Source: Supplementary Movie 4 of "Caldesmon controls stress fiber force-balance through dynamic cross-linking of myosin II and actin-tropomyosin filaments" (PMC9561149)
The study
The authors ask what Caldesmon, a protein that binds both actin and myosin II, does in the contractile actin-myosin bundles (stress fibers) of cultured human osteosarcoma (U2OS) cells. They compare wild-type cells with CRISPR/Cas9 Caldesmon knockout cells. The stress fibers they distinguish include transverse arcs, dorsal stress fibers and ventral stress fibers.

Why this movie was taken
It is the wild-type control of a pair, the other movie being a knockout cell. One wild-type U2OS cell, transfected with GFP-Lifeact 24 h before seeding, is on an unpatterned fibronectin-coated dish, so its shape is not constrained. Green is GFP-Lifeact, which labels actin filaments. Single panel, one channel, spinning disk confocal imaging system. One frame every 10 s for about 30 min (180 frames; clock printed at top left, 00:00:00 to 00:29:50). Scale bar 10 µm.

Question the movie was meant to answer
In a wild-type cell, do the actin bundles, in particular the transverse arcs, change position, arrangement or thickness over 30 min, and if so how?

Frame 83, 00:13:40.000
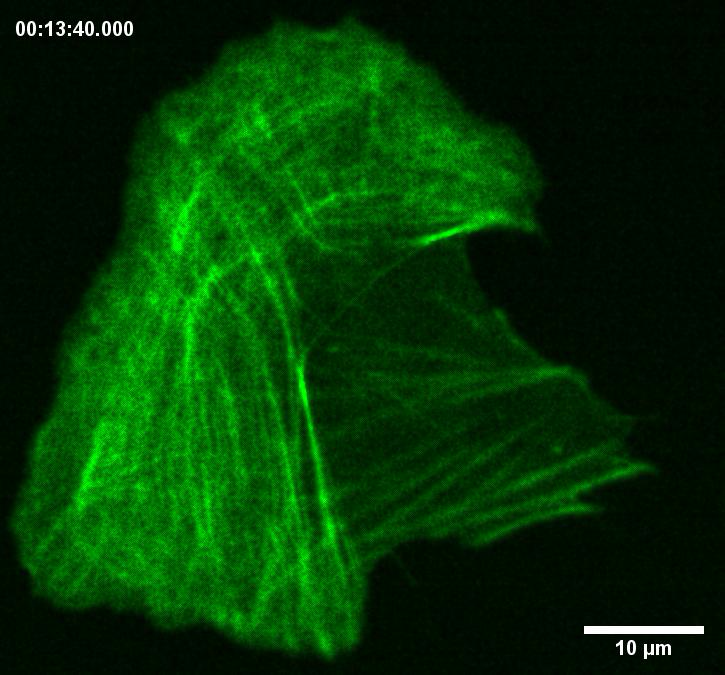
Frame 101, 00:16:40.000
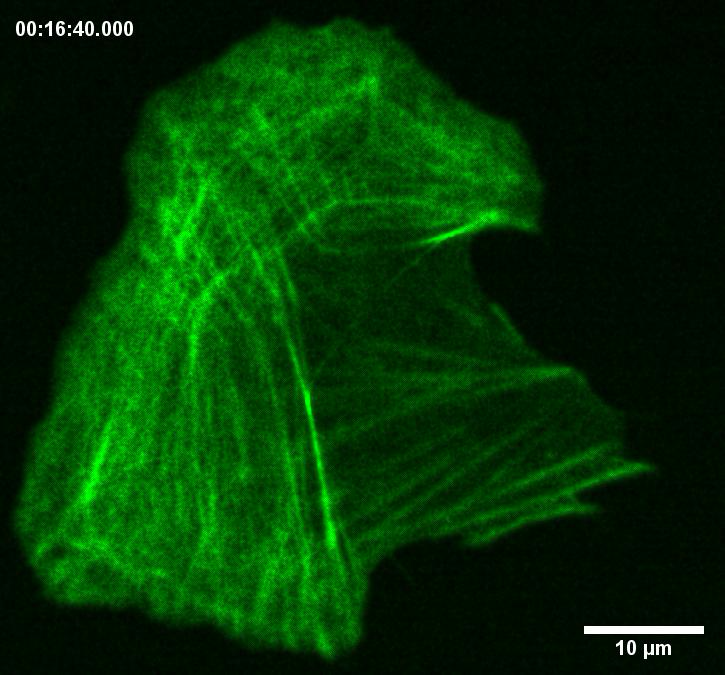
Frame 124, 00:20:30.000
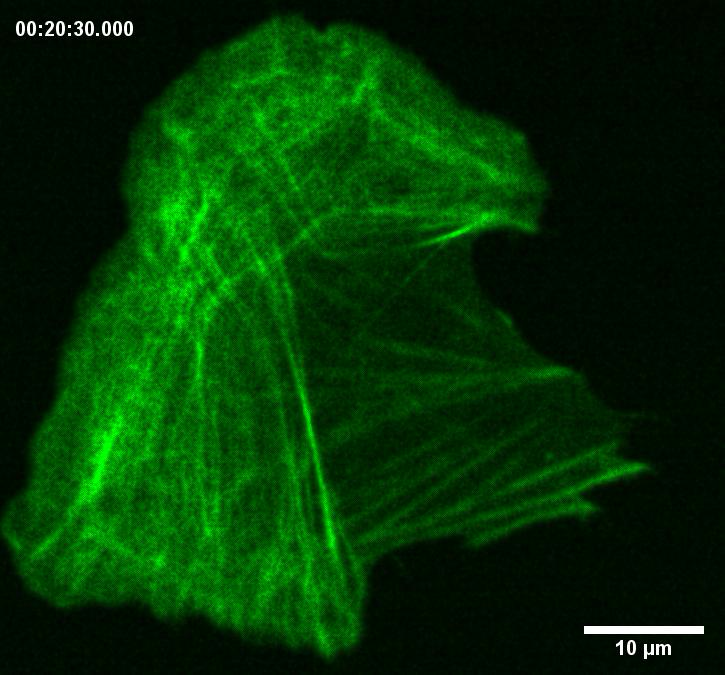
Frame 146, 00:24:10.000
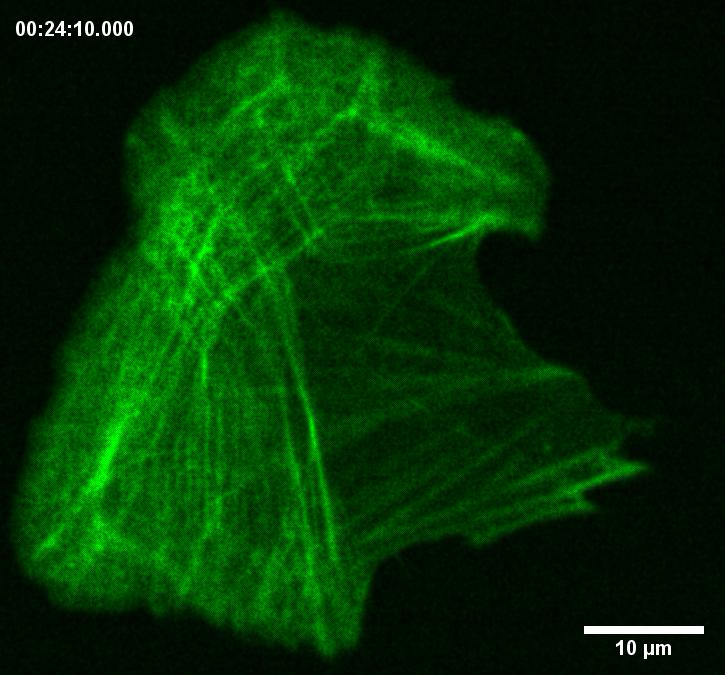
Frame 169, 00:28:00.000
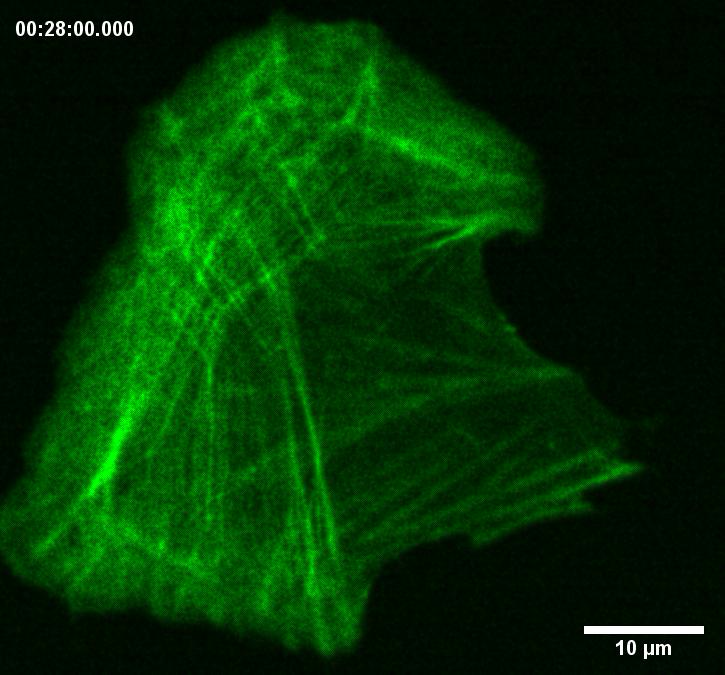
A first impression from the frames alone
A thick bundle condenses almost in place from diffuse cortical actin, in line with a corner fiber. Seen: a diffuse patch where oblique bundles met an edge-parallel band (about frames 57-72) sharpens into a short bundle by about frame 82. It then brightens and lengthens until the end, travelling far less than the upper inner arc. Its outer end lines up with a straight fiber to the front corner. Established: in the textbook route, arcs flow inward and fuse into ventral fibers, while other work describes stress fibers condensing directly from the myosin-rich cortex. Inference: this bundle may be taking the direct route, or a mixed one in which anchorage turns contraction into thickening instead of travel. Fusion of unresolved small arcs remains possible.

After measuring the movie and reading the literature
Thick actin bundle grows as faster actin arrives
In one cell, a thick actin bundle near a front corner starts as a thin line just behind the cell edge, drifts inward, and thickens while actin on its edge side moves faster than it does; this fits the textbook route better than condensation in place, but single fibers merging into it could not be cleanly counted.

Stress fibers in U2OS cells are thought to come mainly from transverse arcs: thin bundles that form behind the lamellipodium, drift inward, tie on to radial fibers and fuse. A rarer route condenses thin fibers straight from the cortex. The first reader saw a thick bundle grow near the front corner and suggested the direct route or a mixture.

What could not be settled comes first. No myosin or adhesion label exists for this cell, and the most direct test, counting lines that merge into the bundle, came out weak: 3 of 15 outer and 4 of 17 inner lines were last seen within 1.3 µm of it. Everything below concerns one bundle in one cell.

The bundle is real. It is the largest patch of ridge growth in the movie; from frame 57 to 179 its peak rises from 163 to 238 and its width from 0.6 to 1.3 µm. Background and right-hand fibers are steady.

The description needs two corrections. A thin line is visible by frames 43-49, before the stated onset, and it drifts about 2 µm inward. Only its corner-side end stops, slowing from 0.16 to about 0 µm/min, while the rest still moves at 0.07-0.09.

Relative flow favours supply from the edge side. Edge-side actin outruns the bundle in 10 of 12 segment-epochs, by 0.10-0.29 µm/min; at 80 control ridge-epochs elsewhere in the lamella the median is 0.007 and 15% exceed 0.08. The units are neighbours in one cell, not independent.

Several measurements pull the other way. The two exceptions fall in the first epoch, one of them in the corner segment where the bundle first appears, so inflow is not shown to start it. Among control ridges closing speed does not predict brightening (rho -0.07). Intensity within 3 µm is flat while the core rises and the inner strip falls, so existing filaments are regathered, which local condensation would also give.

The corner fiber is there, with a nearly stationary bright spot at its end from frame 110. That it is an adhesion, and that it holds the bundle back, is untested.

The source paper reports arc fusion for this movie and shows it in this cell, for another arc and the first 9 min. Tojkander and colleagues reported fusion starting where arcs meet dorsal fibers. Published cortical fibers are thin and mostly beneath the nucleus. The best reading is ordinary arc growth and fusion (about 65%); a mixture with local gathering (about 23%) remains open, and purely direct condensation is unlikely (about 10%). Interest is low.

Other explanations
(1) Mixed: inflow plus local gathering of unresolved meshwork, with a held end turning drift into thickening. For: flat band intensity with inner-strip loss, gaps shrinking on both sides, stalled corner end, first-epoch exceptions. Against: nothing decisive; it grades into ordinary arc fusion. About 23%.
(2) Direct condensation from diffuse cortex without precursor bundles. For: diffuse look at raw contrast, no edge-side closing in the corner segment at onset, flat band intensity. Against: a thin line precedes the thickening and drifts with the arc flow; later edge-side closing in 8 of 8 segment-epochs after frame 86; published cortical fibers are thin and mostly under the nucleus. About 10%.
(3) Focus, display or bleaching artefact. Against: steady background, static fibers, one place only. About 2%; a slow height change of this bundle alone cannot be excluded.

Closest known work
Nearest: PMC4714978 (opened, passages read). U2OS arcs fuse during inward flow into thick bundles, and fusion often starts where arcs connect to dorsal fibers. Same: cell line, thickening of a drifting arc linked to a radial fiber. Differs: other probes, adhesion and force data. Left as new: only the example of one arc whose corner-side end stalls while the rest drifts.
PMC7877910 (opened, passages read): cortical stress fibers form from cortex by myosin pulses without arcs. Same: cell line and the first reader's route. Differs: thin, mostly under the nucleus or at the rear.
PMC9561149 (source, opened): reports arc fusion for this movie.
PMC5256887 (not opened, abstract opening only): simulated network condensing into a bundle.

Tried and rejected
My first statement that merging arcs were largely shown: withdrawn after the relaxed line count (3 of 15 outer lines, 4 of 17 inner lines last seen within 1.3 µm). The strict tracker found one inner ending. My first account gave the local-gathering budget too little weight. Closing speed as a general predictor of brightening: not supported in controls (rho -0.07). The ridge minus inner-side difference has no fixed sign (-0.145 to 0.184), so convergence from the inner side is not claimed. One registration patch on the right gave 3-11 px offsets because its contents moved; no drift correction was made.

